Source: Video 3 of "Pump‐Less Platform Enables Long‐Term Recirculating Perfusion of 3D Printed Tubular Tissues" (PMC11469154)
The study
The authors build UniPlate, a pumpless, gravity-driven plate on a programmable rocker, in which medium is perfused through tubular tissues. A printed gelatin template is cast in fibrin gel and melted out, and the open channel is lined with human umbilical vein endothelial cells (GFP-HUVECs). They test whether circulating immune cells can be used in it.

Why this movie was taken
It belongs to the monocyte tests. Human THP-1 monocytes in suspension (1.5 million cells per mL) were added to the inlet well of a device holding an engineered vessel. The view is a single transmitted-light panel with no fluorescent marker; the vessel channel runs horizontally, with fibrin gel above and below. The opening label reads "Monocytes perfusion_0h", the start of the 24 h experiment. Scale bar 500 µm. No running clock is printed; the frame interval, playback speed and rocker position during filming are not stated. Whether other time points are included is unsure.

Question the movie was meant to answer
How do the monocytes behave inside the vessel channel, and do they move or stay in place?

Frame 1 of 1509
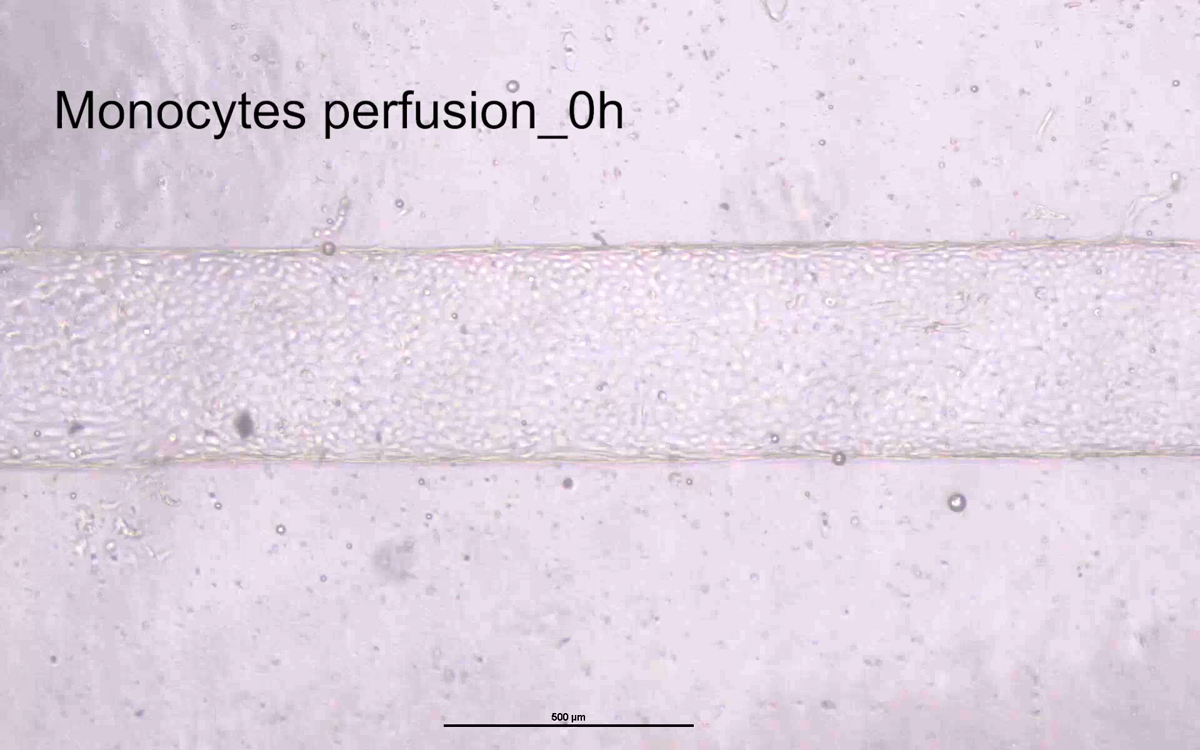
The system is an engineered vessel: HUVECs line an open channel through fibrin, and THP-1 monocytes have just been added upstream in its medium. The endothelium already looks like a mature lining, since tightly packed, bright-bodied cells pave the roughly 0.4 mm wide channel, with no obvious bare patches. Along both walls they appear as thin, drawn-out lines, largely because the curved lining is seen edge-on there. A few short, branched or beaded structures enter the gel from the wall; they are probably endothelial sprouts, though transmitted light cannot confirm their identity.

On the rocker, a height difference between wells drives medium through the lumen, so suspended monocytes should be carried by flow. Known from other work, resting endothelium displays few adhesion molecules such as E-selectin and VCAM-1, whereas inflamed endothelium captures monocytes through selectin-mediated rolling followed by integrin-mediated arrest. The experiment therefore probes whether these cells travel freely, roll, settle or stick.

At this nominal 0 h, small round bodies lie over the lining and could be monocytes, but similar ones sit in the gel, beyond the reach of luminal flow. One still frame cannot separate circulating cells from attached ones; displacement relative to the fixed endothelium will.

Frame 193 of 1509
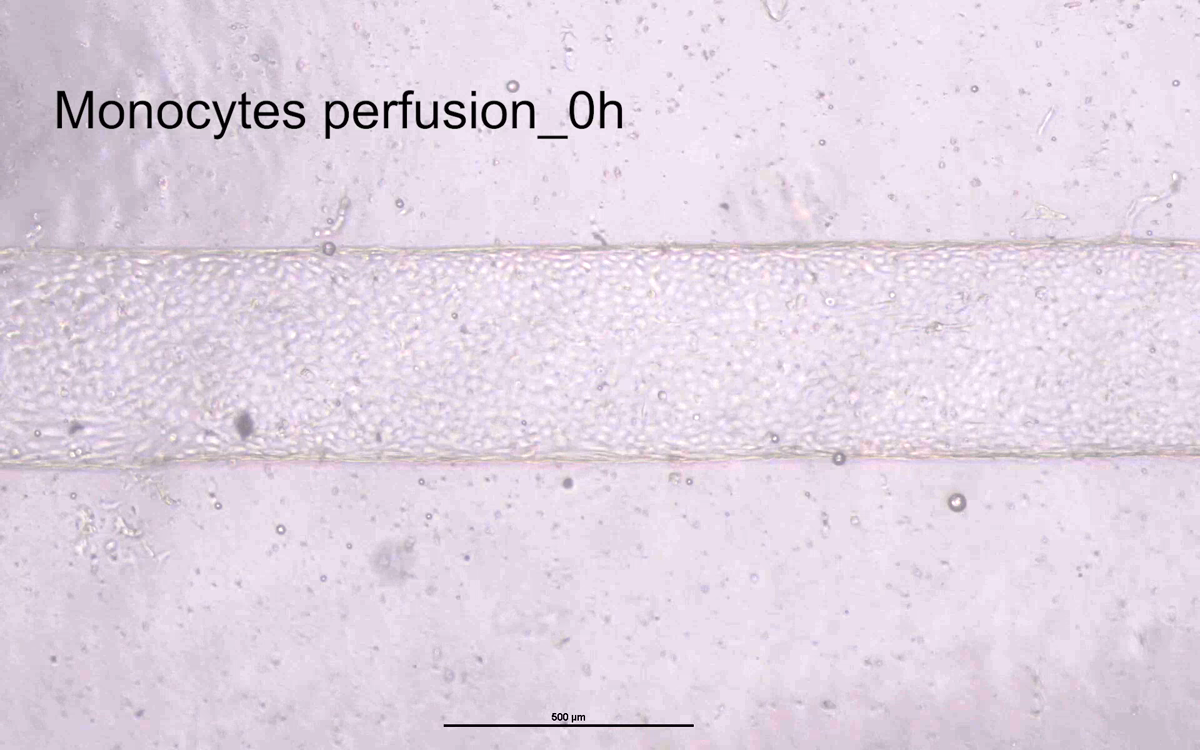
The lumen is carrying round bodies, very likely THP-1 cells, past the endothelium in one direction without capturing them. At almost every moment about seven sharp, bright-centred bodies roughly 11–16 µm across, a plausible THP-1 size, lie over the lining. Many can be followed through successive views, always moving from the end of the vessel near the dark clump toward the far end. Those in midstream advance about 0.3 mm per frame and those beside the walls about 0.1 mm, the profile expected of laminar flow. The HUVEC pattern, the walls, the probable sprouts and the bodies in the gel hold position, so drift of the vessel does not explain the motion.

This narrows the first note: the darker bodies over the lining that stay put, including the large dark clump near the lower wall, are not freely circulating cells. They could be attached cells, debris or material in the gel above or below the lumen. The absence of new arrest fits a resting endothelium, but fast flow or too short a contact time could look the same.

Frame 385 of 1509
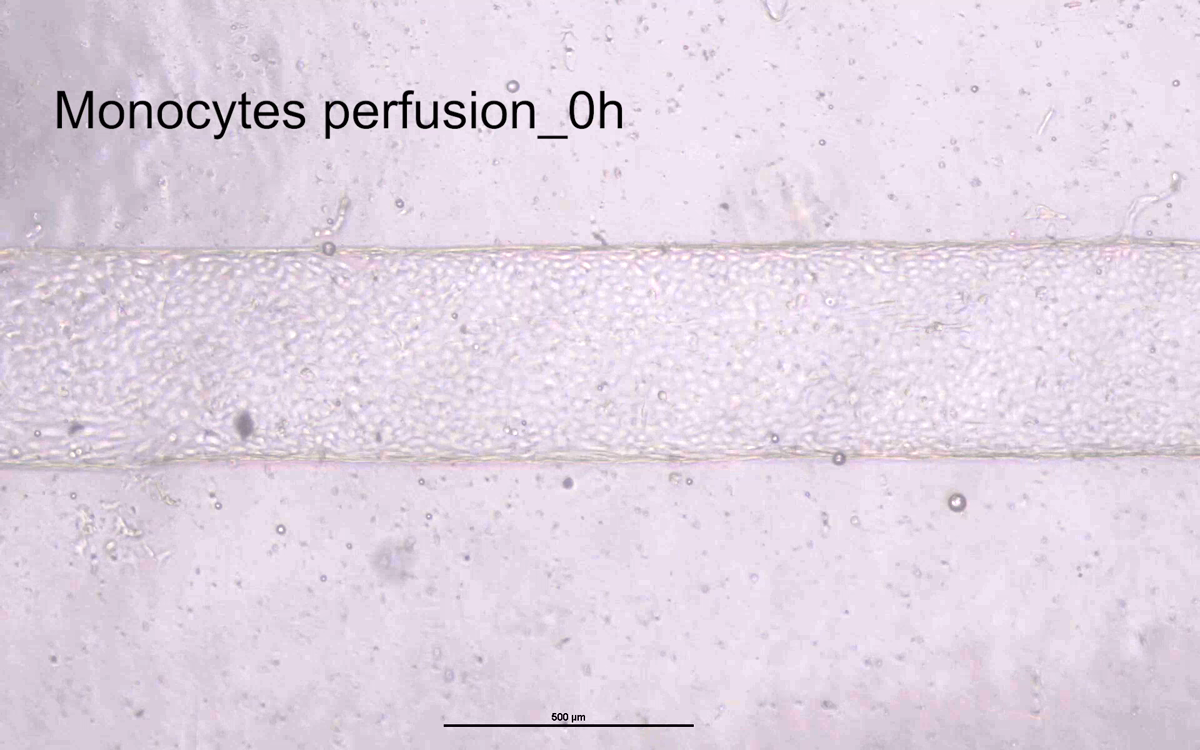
THP-1 cells keep streaming through the lumen in the same downstream direction, and none is visibly accumulating on the HUVEC lining. About eight sharp round bodies are in view at a typical moment, falling briefly to one or two and rising to about fifteen, so the suspension arrives unevenly. Each body has left its place by the next view, and those that can be followed move steadily away from the dark-clump end. The endothelial pattern, dark clump and small dark bodies over the lining keep their places, and the probable sprouts neither lengthen nor retract.

If the lumen is roughly a cylinder filled at the inlet concentration, this stretch should hold about 500 monocytes at a time, far more than can be picked out. The suspension may be diluted or not fully arrived, cells may have settled in the inlet well, or most may lie outside the plane of focus or be hidden against the endothelium. Steady passage without build-up argues against widespread new arrest on this lining.

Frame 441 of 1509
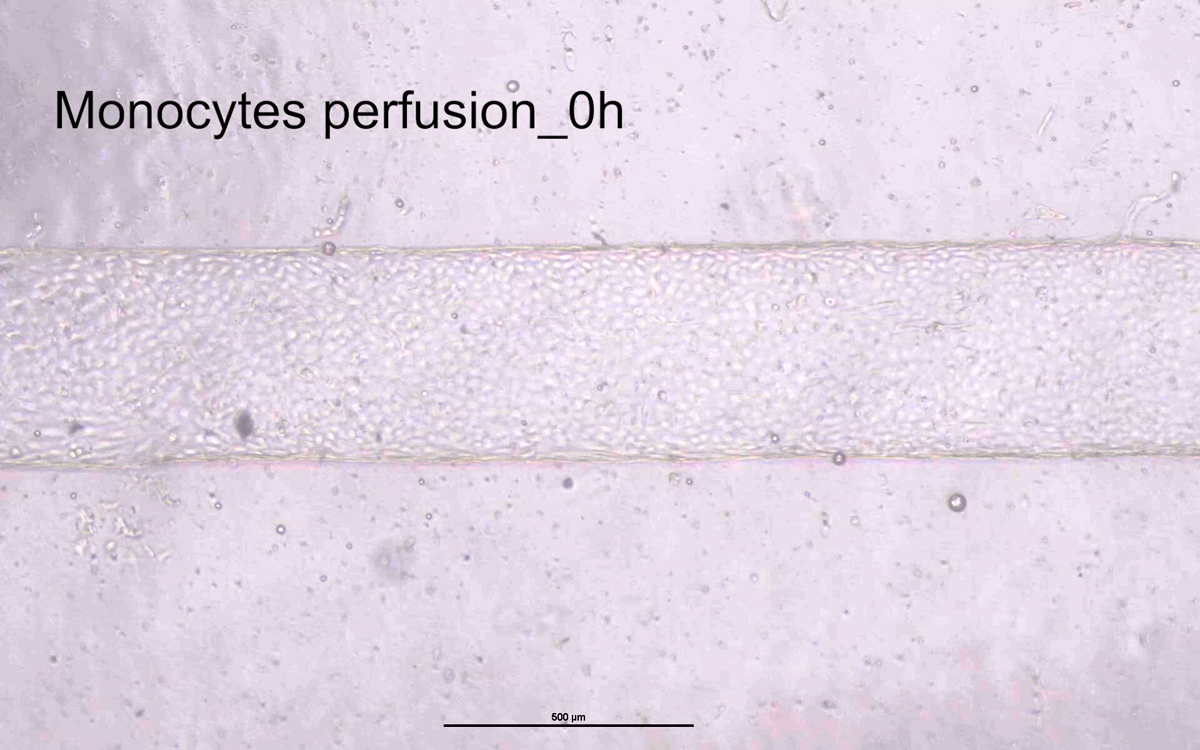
THP-1 cells are still carried downstream past an endothelium that does not visibly change. The HUVEC lining stays continuous, the probable sprouts keep their shape, and the dark clump and small bodies over the endothelium remain where they were. About seven moving bodies are in view at a time, after a brief lull near the start. None stays at one place from one view to the next, so no new lasting arrest is seen.

Gravity offers a check on why they stay suspended. A cell of this size should sink at several micrometres per second, crossing this lumen in about a minute if flow stopped. At steps of roughly 0.2–0.3 mm per frame, a cell passes through the whole visible stretch in about ten frames. Unless the recording is greatly slowed or sped up, that is far too quick for it to settle, which fits the absence of a settled layer.

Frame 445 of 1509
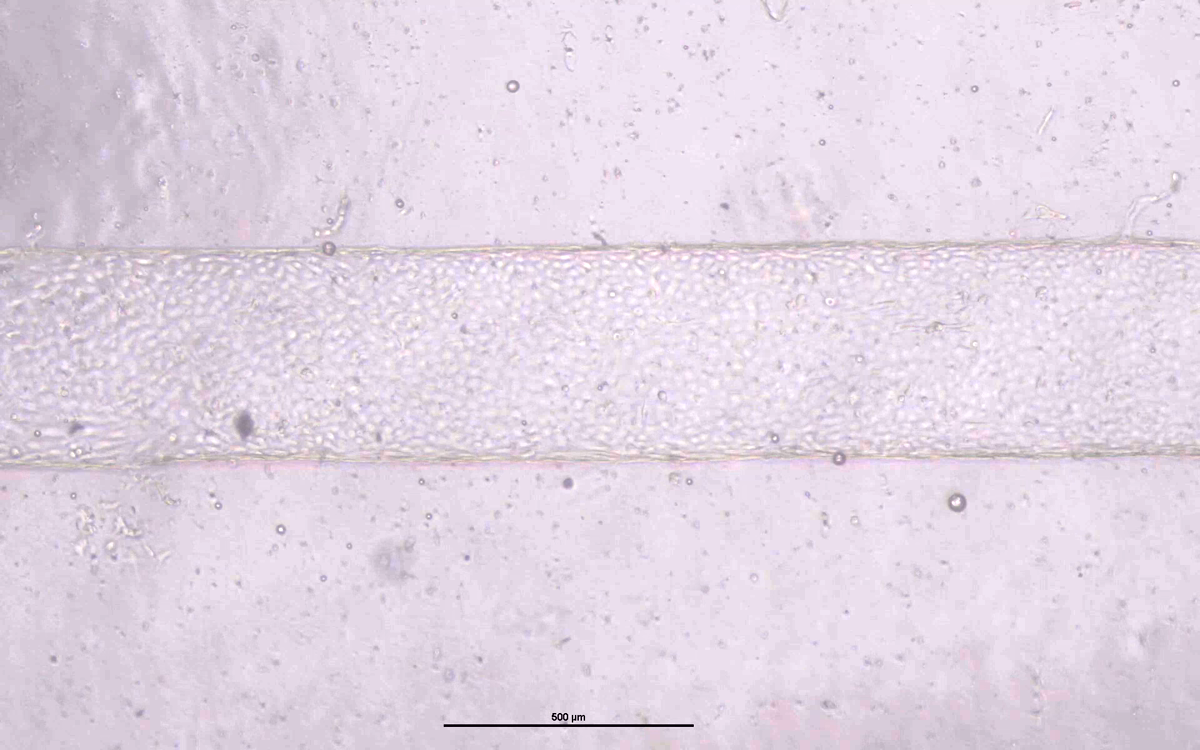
THP-1 cells are moving through the lumen without being held, while the vessel around them does not visibly change. About nine small, round, bright bodies, roughly 12–14 µm across, lie over the endothelium at once, spread along the whole visible stretch and not only near the dark clump. Every one has left its place within a few frames, while neighbouring HUVECs and darker attached or embedded bodies stay exactly where they were.

Such quick loss argues against firm, integrin-mediated arrest of these particular cells. Bodies that can be matched between views have moved several hundred micrometres downstream, continuing the one-way transport seen so far. Jumps this large in so few frames are carriage by flow; a cell rolling on selectins would shift far less, unless the recording is greatly sped up.

The opening "0h" label has disappeared, but the identical endothelial pattern indicates the same recording rather than a later time point.

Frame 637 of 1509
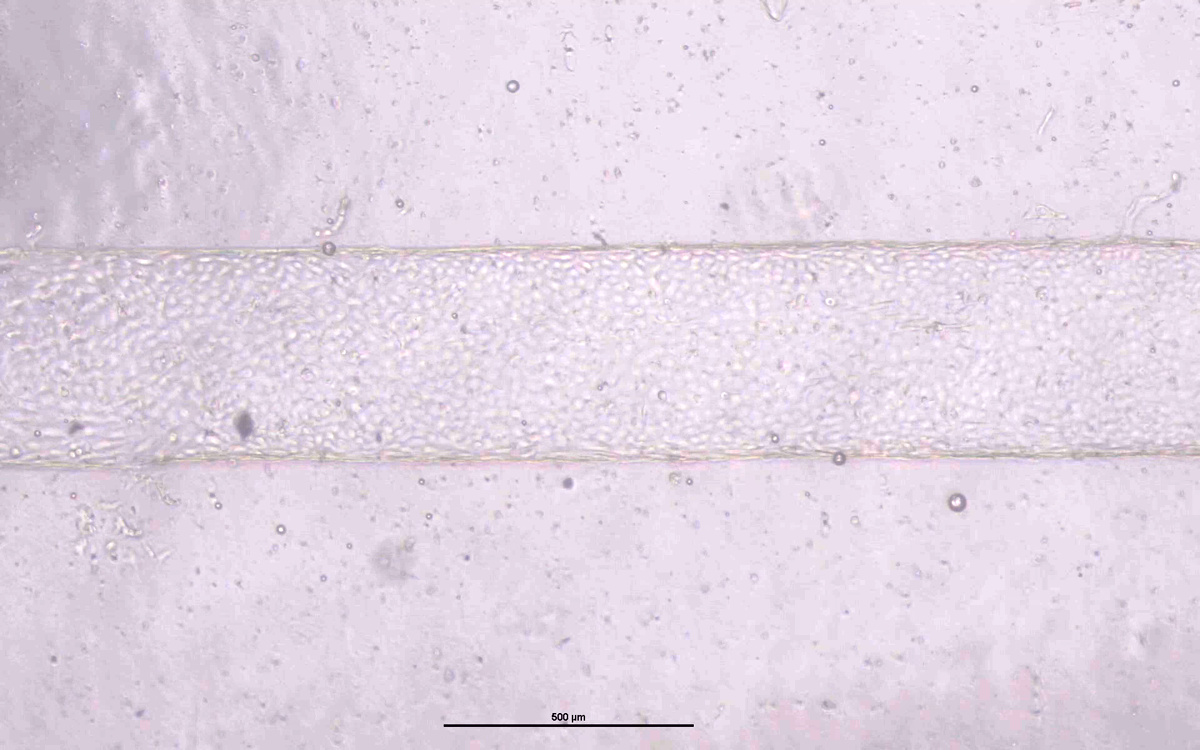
THP-1 cells continue to stream downstream, about seven in view at a time and up to about fifteen, and none builds up on the endothelium. Midstream cells move roughly 0.36 mm per frame and those beside the walls several times slower.

One small change appears on or near the lining. Near the centreline, midway along the vessel, a small dark sliver becomes visible beside a fixed ring-shaped body and shifts about 10 µm toward the inflow end. Because it moves against the stream, simple drag on a loose cell does not explain it. It could be a protrusion, a pivoting strand or something outside the lumen, and it is not a round cell seen arriving. The clump, most small dark bodies and the probable sprouts keep their places.

The lining offers a clue about flow history. Away from the walls, most HUVECs look short and oval, with little shared alignment along the vessel. In other work, HUVECs aligned only after 48 h at 6.6–10 dyn/cm² or 96 h at 1.7–2.5 dyn/cm² [PMC9483120], whereas a later study with this plate reports about 0.4 dyn/cm² at a 15° tilt [PMC11973944]. Weak shear could therefore explain the shape, although the shear here is not given.

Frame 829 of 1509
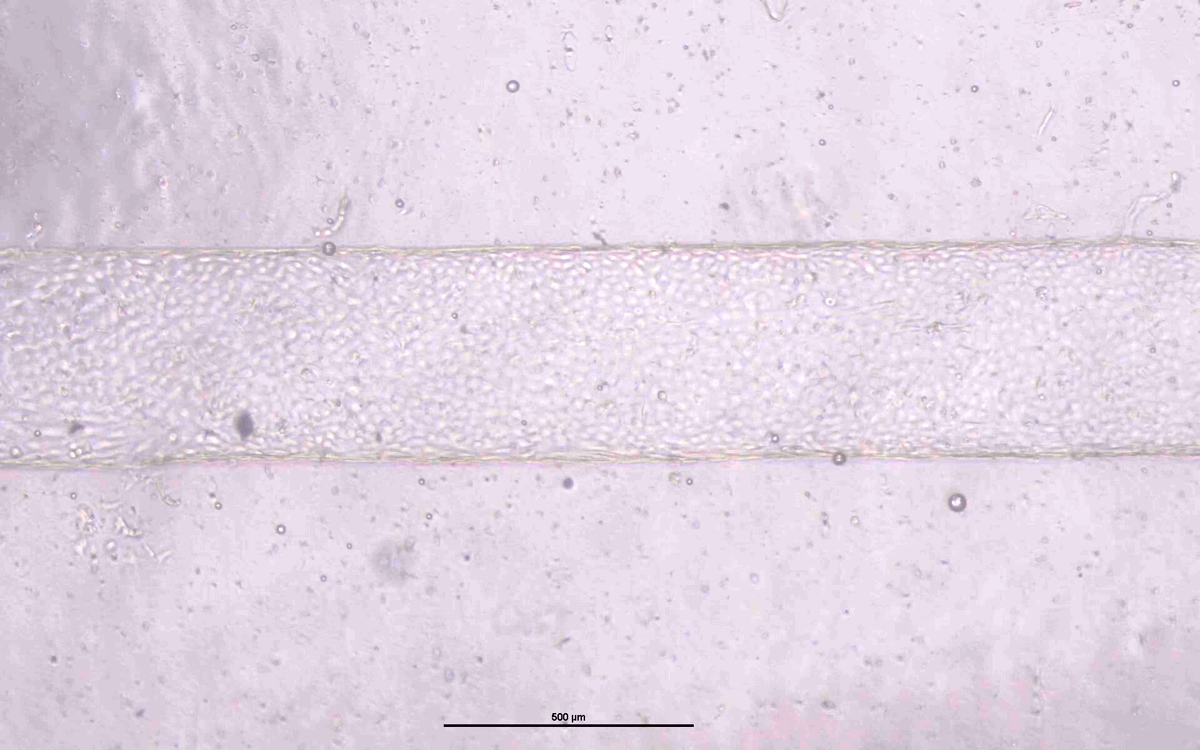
THP-1 cells keep passing downstream without being held. About seven or eight are in view at a time, and pairs of cells close to the wall can be followed through several views as they travel the length of the vessel. Near the walls they advance about 0.13 mm per frame, against about 0.34 mm in midstream. This is the slowing toward the wall expected of laminar tube flow. The visible cells are thus not just a slow minority, since fast midstream ones appear sharply too.

Cells near the wall are those best placed to touch endothelial adhesion molecules, yet they keep moving at a steady pace, which argues against strong capture. The HUVEC lining, dark clump and probable sprouts do not change. The dark sliver beside the ring-shaped body lengthens and shifts about 14 µm further toward the inflow end. A separate small fixed body near the upper wall creeps about 5 µm downstream. That creep could be an attached cell crawling or a loosely held body being dragged; its identity is not shown.

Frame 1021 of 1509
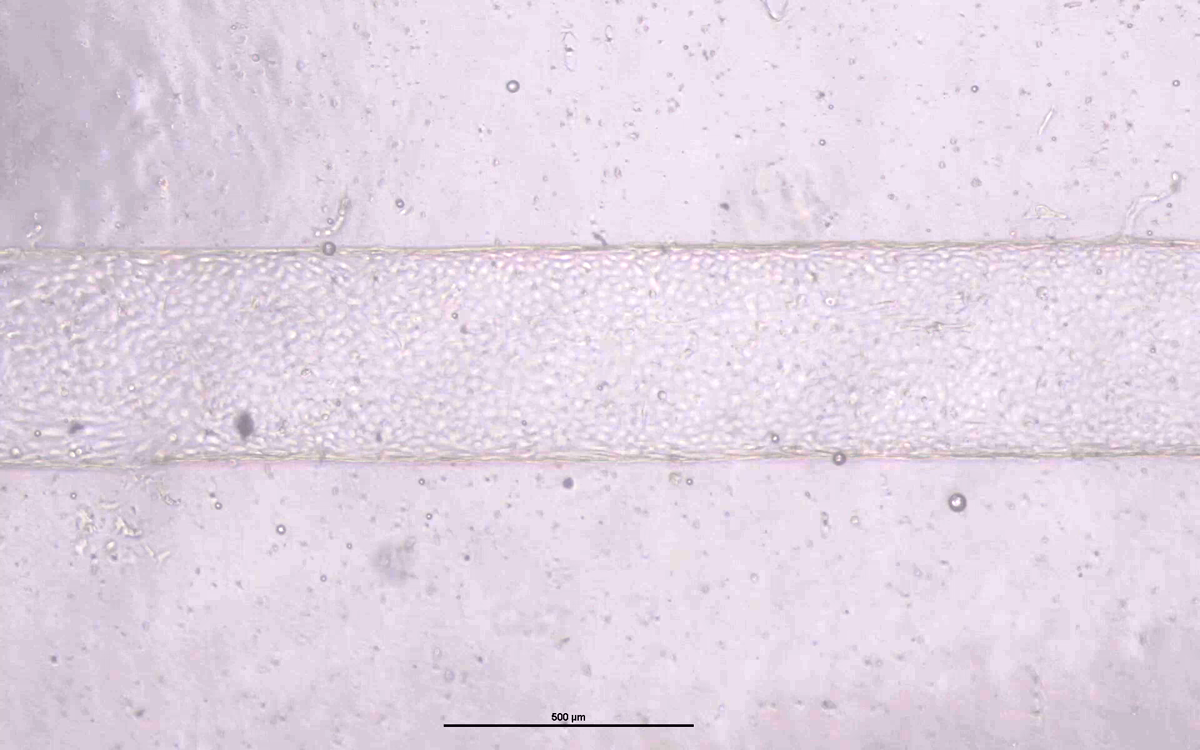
THP-1 cells are still carried downstream, and the endothelium is not visibly gaining attached ones. About six moving bodies are in view at a typical moment, slightly fewer than before, and those that can be followed all travel the same way. The HUVEC pattern, dark clump and probable sprouts keep their places. The small body near the upper wall creeps a further 3 µm or so downstream, and the dark sliver near the centreline has almost stopped moving.

Size helps rule out some of the stationary candidates for arrested cells. The dark-rimmed round bodies sitting on the two wall lines are roughly 25–30 µm across, about twice the expected diameter of a THP-1 cell, and an even larger one lies in the gel. They are more likely bubbles or droplets than single captured monocytes. The smaller fixed bodies over the lining remain ambiguous, but they were there before this interval and do not show new adhesion.

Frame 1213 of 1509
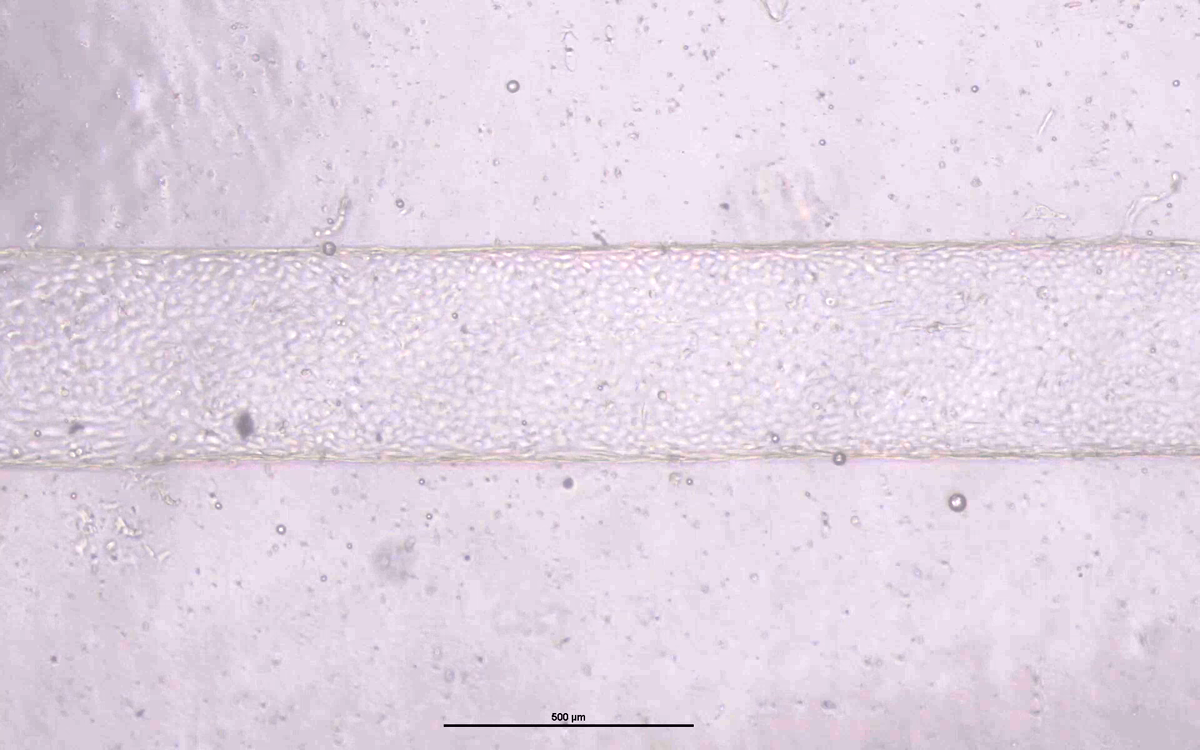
The endothelium still shows no lasting capture of THP-1 cells, although they continue to stream past it. About seven are in view at a time, and a denser group of nearly twenty passes together about two-thirds of the way through the interval, again moving downstream. Even this pulse leaves nothing behind. The HUVEC lining stays continuous, without gaps or retracting cells, and the clump and probable sprouts keep their places. Small local changes do occur: a thin dark strand toward the outflow end tilts and lengthens, and the small body near the upper wall creeps about 4 µm downstream.

Timing matters for reading this lack of arrest. In other work, endothelial cells need roughly one to several hours after an inflammatory signal to make and display E-selectin and VCAM-1. If this recording is as early as its "0h" label says, it probably tests the lining's baseline stickiness and cannot show whether longer contact with monocytes would later activate it.

